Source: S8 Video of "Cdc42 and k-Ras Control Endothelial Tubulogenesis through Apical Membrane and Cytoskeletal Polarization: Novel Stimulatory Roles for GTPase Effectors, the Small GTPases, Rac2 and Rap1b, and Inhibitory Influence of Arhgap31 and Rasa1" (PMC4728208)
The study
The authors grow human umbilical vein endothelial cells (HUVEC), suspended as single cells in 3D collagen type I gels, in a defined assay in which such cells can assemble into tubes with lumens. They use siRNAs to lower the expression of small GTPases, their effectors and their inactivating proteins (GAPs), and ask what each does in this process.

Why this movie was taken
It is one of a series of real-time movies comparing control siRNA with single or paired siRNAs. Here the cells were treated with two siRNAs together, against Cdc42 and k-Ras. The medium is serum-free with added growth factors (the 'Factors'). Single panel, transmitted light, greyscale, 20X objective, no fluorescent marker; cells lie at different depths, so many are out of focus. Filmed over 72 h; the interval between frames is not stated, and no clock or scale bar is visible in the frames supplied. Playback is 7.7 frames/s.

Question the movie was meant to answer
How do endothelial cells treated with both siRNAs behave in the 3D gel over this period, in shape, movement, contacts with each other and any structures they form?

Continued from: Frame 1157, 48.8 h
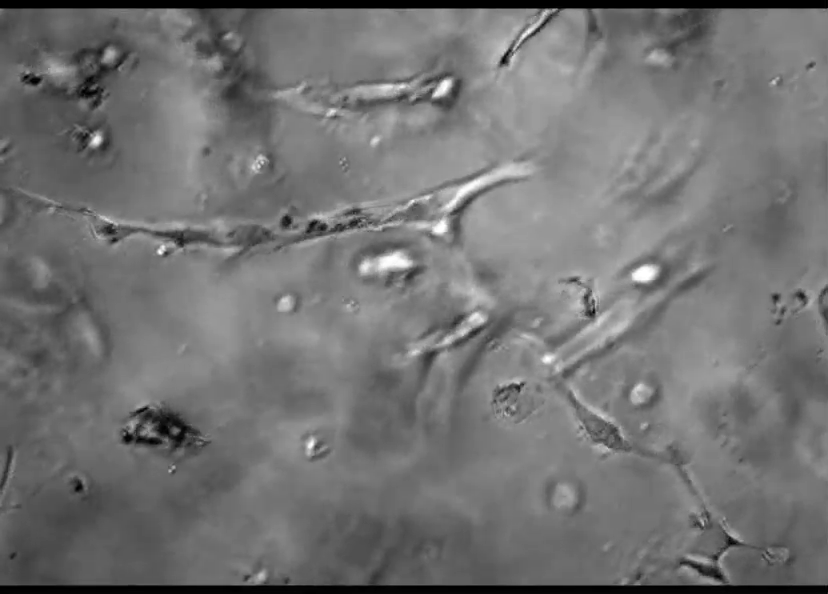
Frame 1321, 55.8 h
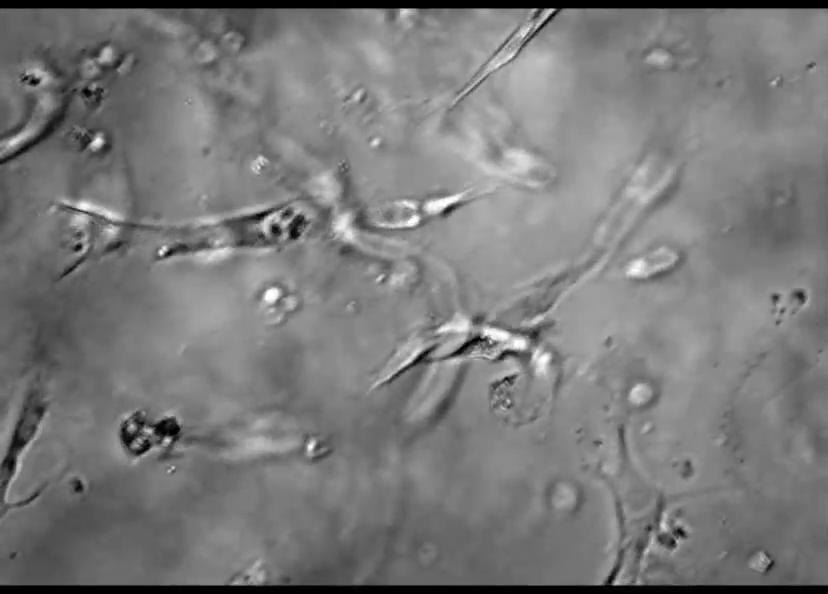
The knockdown cells tear down their best cord and rewire its pieces around a central hub, so the network changes faster than it matures. The left-hand cord thins to a thread in its middle by 50.0 h and loses its left-edge anchor. Its left part then shortens toward the fork by 53.5-54.6 h, as expected when actomyosin pull outlasts adhesion. The fork's long arm shrinks to a small spindle with a sharp-edged oval interior, which could be a vacuole or the nucleus.

The right-hand chain snaps between 50.0 and 51.2 h, recoiling as a rounded mass at the hub and a compact cell below; the latter sends long processes upward by 54.6 h. Meanwhile, a curved strand comes to link the cord to the hub, and a hub cell extends to a defocused partner at upper right. Its paired edges do not prove a lumen.

The lower-left clump extends a process, withdraws it, and ends as dark globules, suggesting deterioration, though a defocused process still lies beside it.

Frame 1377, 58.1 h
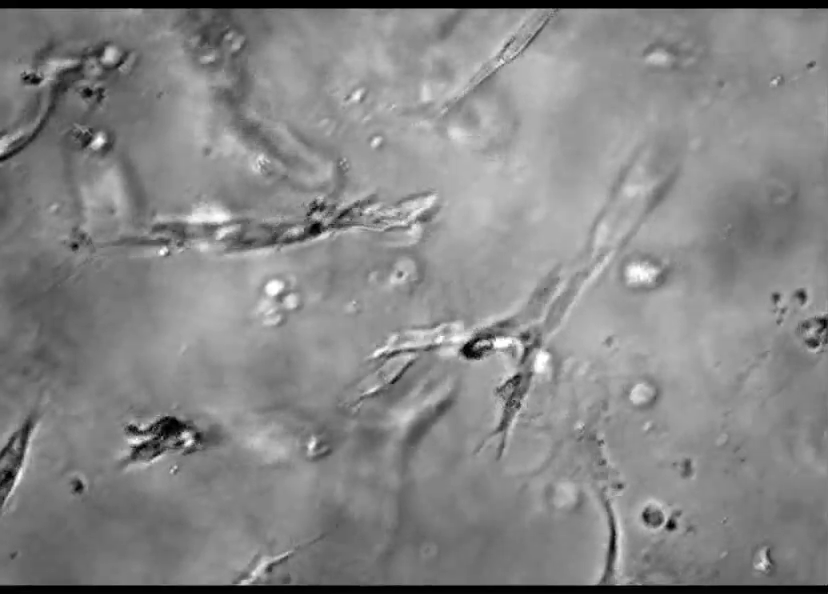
The knockdown cells break the link between cord and hub and then pack each side into a separate cluster, so another multicellular connection fails. The small spindle loses its right tip by 56.2 h. The curved strand fades from view by about 57.0 h, while the defocused cell above the cord ends as a blunt tip just short of it by 58.1 h. That cell may have supplied the strand and withdrawn it. The spindle, meanwhile, joins the cord's end by 56.6-57.0 h. This fits actomyosin shortening with overlapping cells sliding into line, and granules and irregular edges fill the cord rather than an identifiable lumen.

The hub keeps its upper-right partner. Its granular lower cell, pale and rounded at first, narrows into a forked process by 57.8-58.1 h, so protrusion still works late. The partner's paired edges could be two cells side by side.

Retraction continues: the broad lower-right cell narrows to a strand, leaving a dotted trail, and an upper cell rounds by 57.8 h. The lower-left clump grows more jagged, still compatible with deterioration.

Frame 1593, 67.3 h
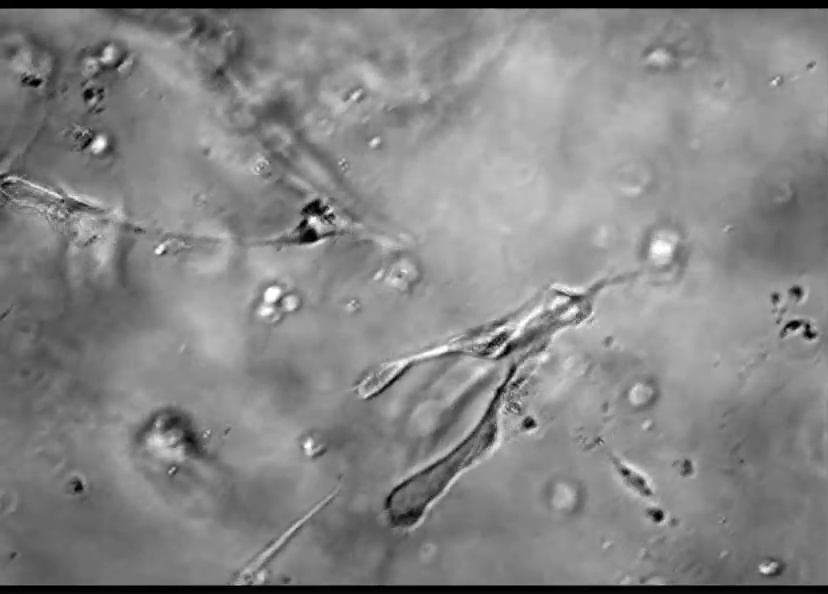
The knockdown cells build their most branched network yet and then collapse it, so late assembly is still undone by contraction. The lower-right strand reaches the hub by about 61.2 h, while the hub's granular lower cell lengthens and its left arm sends out fine processes, making a star by 62.7-64.2 h. One of these processes grows until it reaches or overlaps the lower-left clump at about 64.6–65.4 h. The upper-right partner shortens throughout and has merged into the hub by 65.7 h. The long left process is gone by 65.8 h, and the lower-right link by 67.3 h, leaving a small beaded remnant. Actomyosin pull on weakly anchored arms probably explains this.

Two arms now end in broad, blunt clubs with sharp rims. The lower one is the larger; a vacuole or short lumen is possible, but a thickened, retracted cell end would look the same. A new thin process extends from the hub's upper right to a round cell by 67.3 h.

The left-hand cord regains the left edge by 61.2 h, then thins to a thread as cell mass shifts edgeward. The defocused upper cell appears to meet its dark knot, though perhaps at another depth. The lower-left clump holds a thin process until about 60.0 h and withdraws it by 60.5 h, so part of it was still alive; it then stays compact.

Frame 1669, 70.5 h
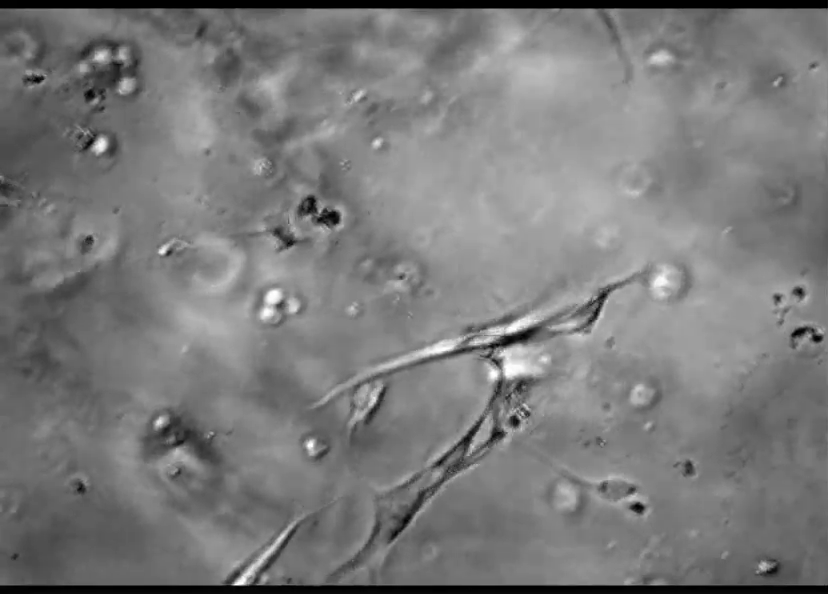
The knockdown cells end this interval as they began, still motile and contractile, with one cord lost while the hub grows new arms. In the left-hand cord, the thread fades from 68.9 h and is no longer continuous by 69.9 h, as its edge-side mass withdraws. The dark knot then separates into globules, suggesting cell death and fragmentation. The defocused upper cell also pulls back, probably through actomyosin contraction after losing anchorage.

At the hub, the lower club sprouts short processes by 67.8-68.3 h, then lengthens into a forked, lattice-like arm. The left club splits into a long pointed arm and a smaller cell beneath it. Both were therefore probably thickened cell ends rather than lumens, or at most transient spaces; the lattice gaps fit overlapping cells better than one shared lumen.

The lower-right "remnant" extends a thin process toward the hub by 68.3 h, so at least part of it was a living cell. Late protrusion persists, but no stable tube is identifiable.

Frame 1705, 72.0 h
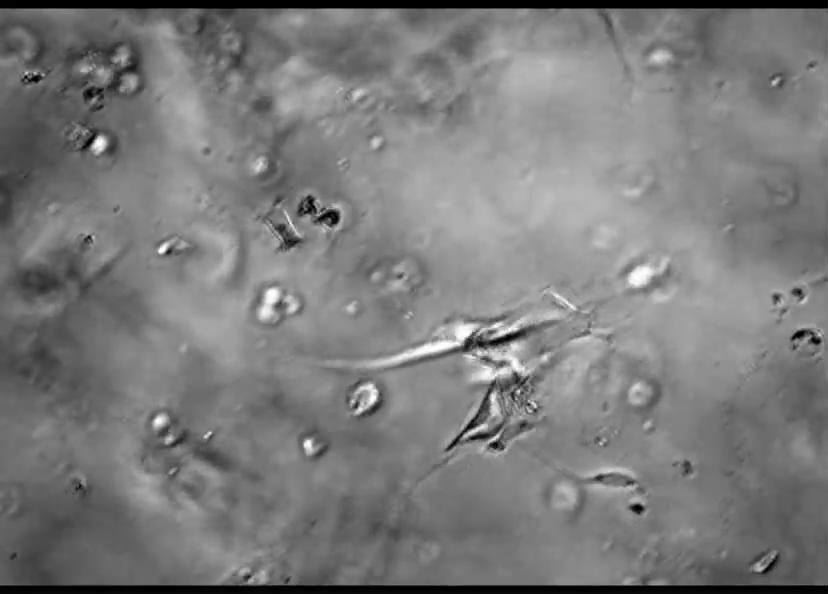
The knockdown cells finish by pulling their last branched network inward, so the movie ends without a stable tube. The hub's lower arm first closes its lattice gaps into one spindle by 71.0 h, supporting overlapping cells rather than a lumen. Its far end then lets go and recoils, fastest after 71.5 h, leaving a thin tail behind a compact, angular body. The upper-right arm touches or overlaps the round cell at its tip until 71.0 h, withdraws by 71.2 h and frays into fine processes. Actomyosin contraction outlasting collagen adhesion probably explains both, and residual actin protrusion the fraying.

The small cell beneath the left arm rounds up by 70.7-71.0 h and stays round, while the lower-left spindle withdraws from view by 71.7 h. The lower-right cell keeps its thread toward the hub. One piece of the fragmented dark knot changes outline and gains straight-edged extensions, so part of it may be alive, contrary to my death reading.

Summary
Endothelial cells build tubes by gripping collagen, protruding, joining neighbours and, in other work, opening a shared lumen through vacuole delivery and MT1-MMP proteolysis. With Cdc42 and k-Ras targeted together, these cells still performed the early steps but did not keep what they built. They began mostly round and dispersed (0 h), and a minority protruded by 4.6 h. Many were elongated and moving by 13.7-19.4 h. From 20.5 to 31.8 h they linked end to end into multicellular cords. Sharp-edged pale spaces repeatedly opened and closed in the left-hand cord (25.7-36.9 h, again at about 46 h) and in one upper cell (41-42 h), none staying open for more than a few hours. The cord parted by 37.4 h, was rebuilt by 45.3-48.8 h, then thinned and finally broke by 69.9 h. A branched hub formed by 55.8 h, peaked as a star at about 62.7-65.4 h, and contracted inward by 72.0 h, while many other cells ended round or as globules. Residual protein or Rac1 probably powers protrusion, with actomyosin pull outlasting adhesion.

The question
The movie answers the descriptive question in part. Treated cells change from round to spindle-shaped (0 and 19.4 h), crawl, and repeatedly make, lose and remake contacts. They form cords (31.8 h) and a branched hub (55.8 h), but by 72.0 h only a compacted hub and scattered cells or fragments remain in focus. No stable, identifiable lumen or tube appears, although defocused paired edges and transient pale spaces leave brief or out-of-plane lumens possible. The companion control movie differs: cells link into branched chains by 12.6 h, and its longest connected structure spans about 60% of the field width by 12-24 h and about 70% at the end, against about 20% and 40% here. Control contacts also break and rearrange, but broad multicellular structures persist to 72 h. The Cdc42 siRNA movie also builds long cords and then shrinks, so loss of late structures is not unique to the pair. Each is one field, and nothing reports remaining protein, so the link to the knockdown is supported, not proved.

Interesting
1. Contacts re-form after rupture, notably in the left-hand cord (37.4-48.8 h). Cells may follow collagen aligned by earlier traction, or tunnels left by earlier cells. The rejoining is fairly certain, the guidance a guess. Test: image collagen by reflectance alongside labelled cells, and inhibit MT1-MMP.

2. Cords often thin and recoil, as if contraction exceeds junction or matrix strength. Recoil is clear, its cause moderately likely; death or matrix softening could contribute. Test: laser-cut cords, lower myosin activity with a ROCK inhibitor or blebbistatin, and image VE-cadherin, comparing with control siRNA.

3. Pale spaces appear and vanish within hours (25.7-36.9, 41-42 and about 46 h), and some rounded or shrivelled cells spread again. The spaces could be failed lumens, vacuoles or overlapping cells; confidence is low. Recovery is more secure, so rounding alone does not mean death. Test: confocal imaging with membrane label and fluid-phase dextran, plus a live caspase reporter.

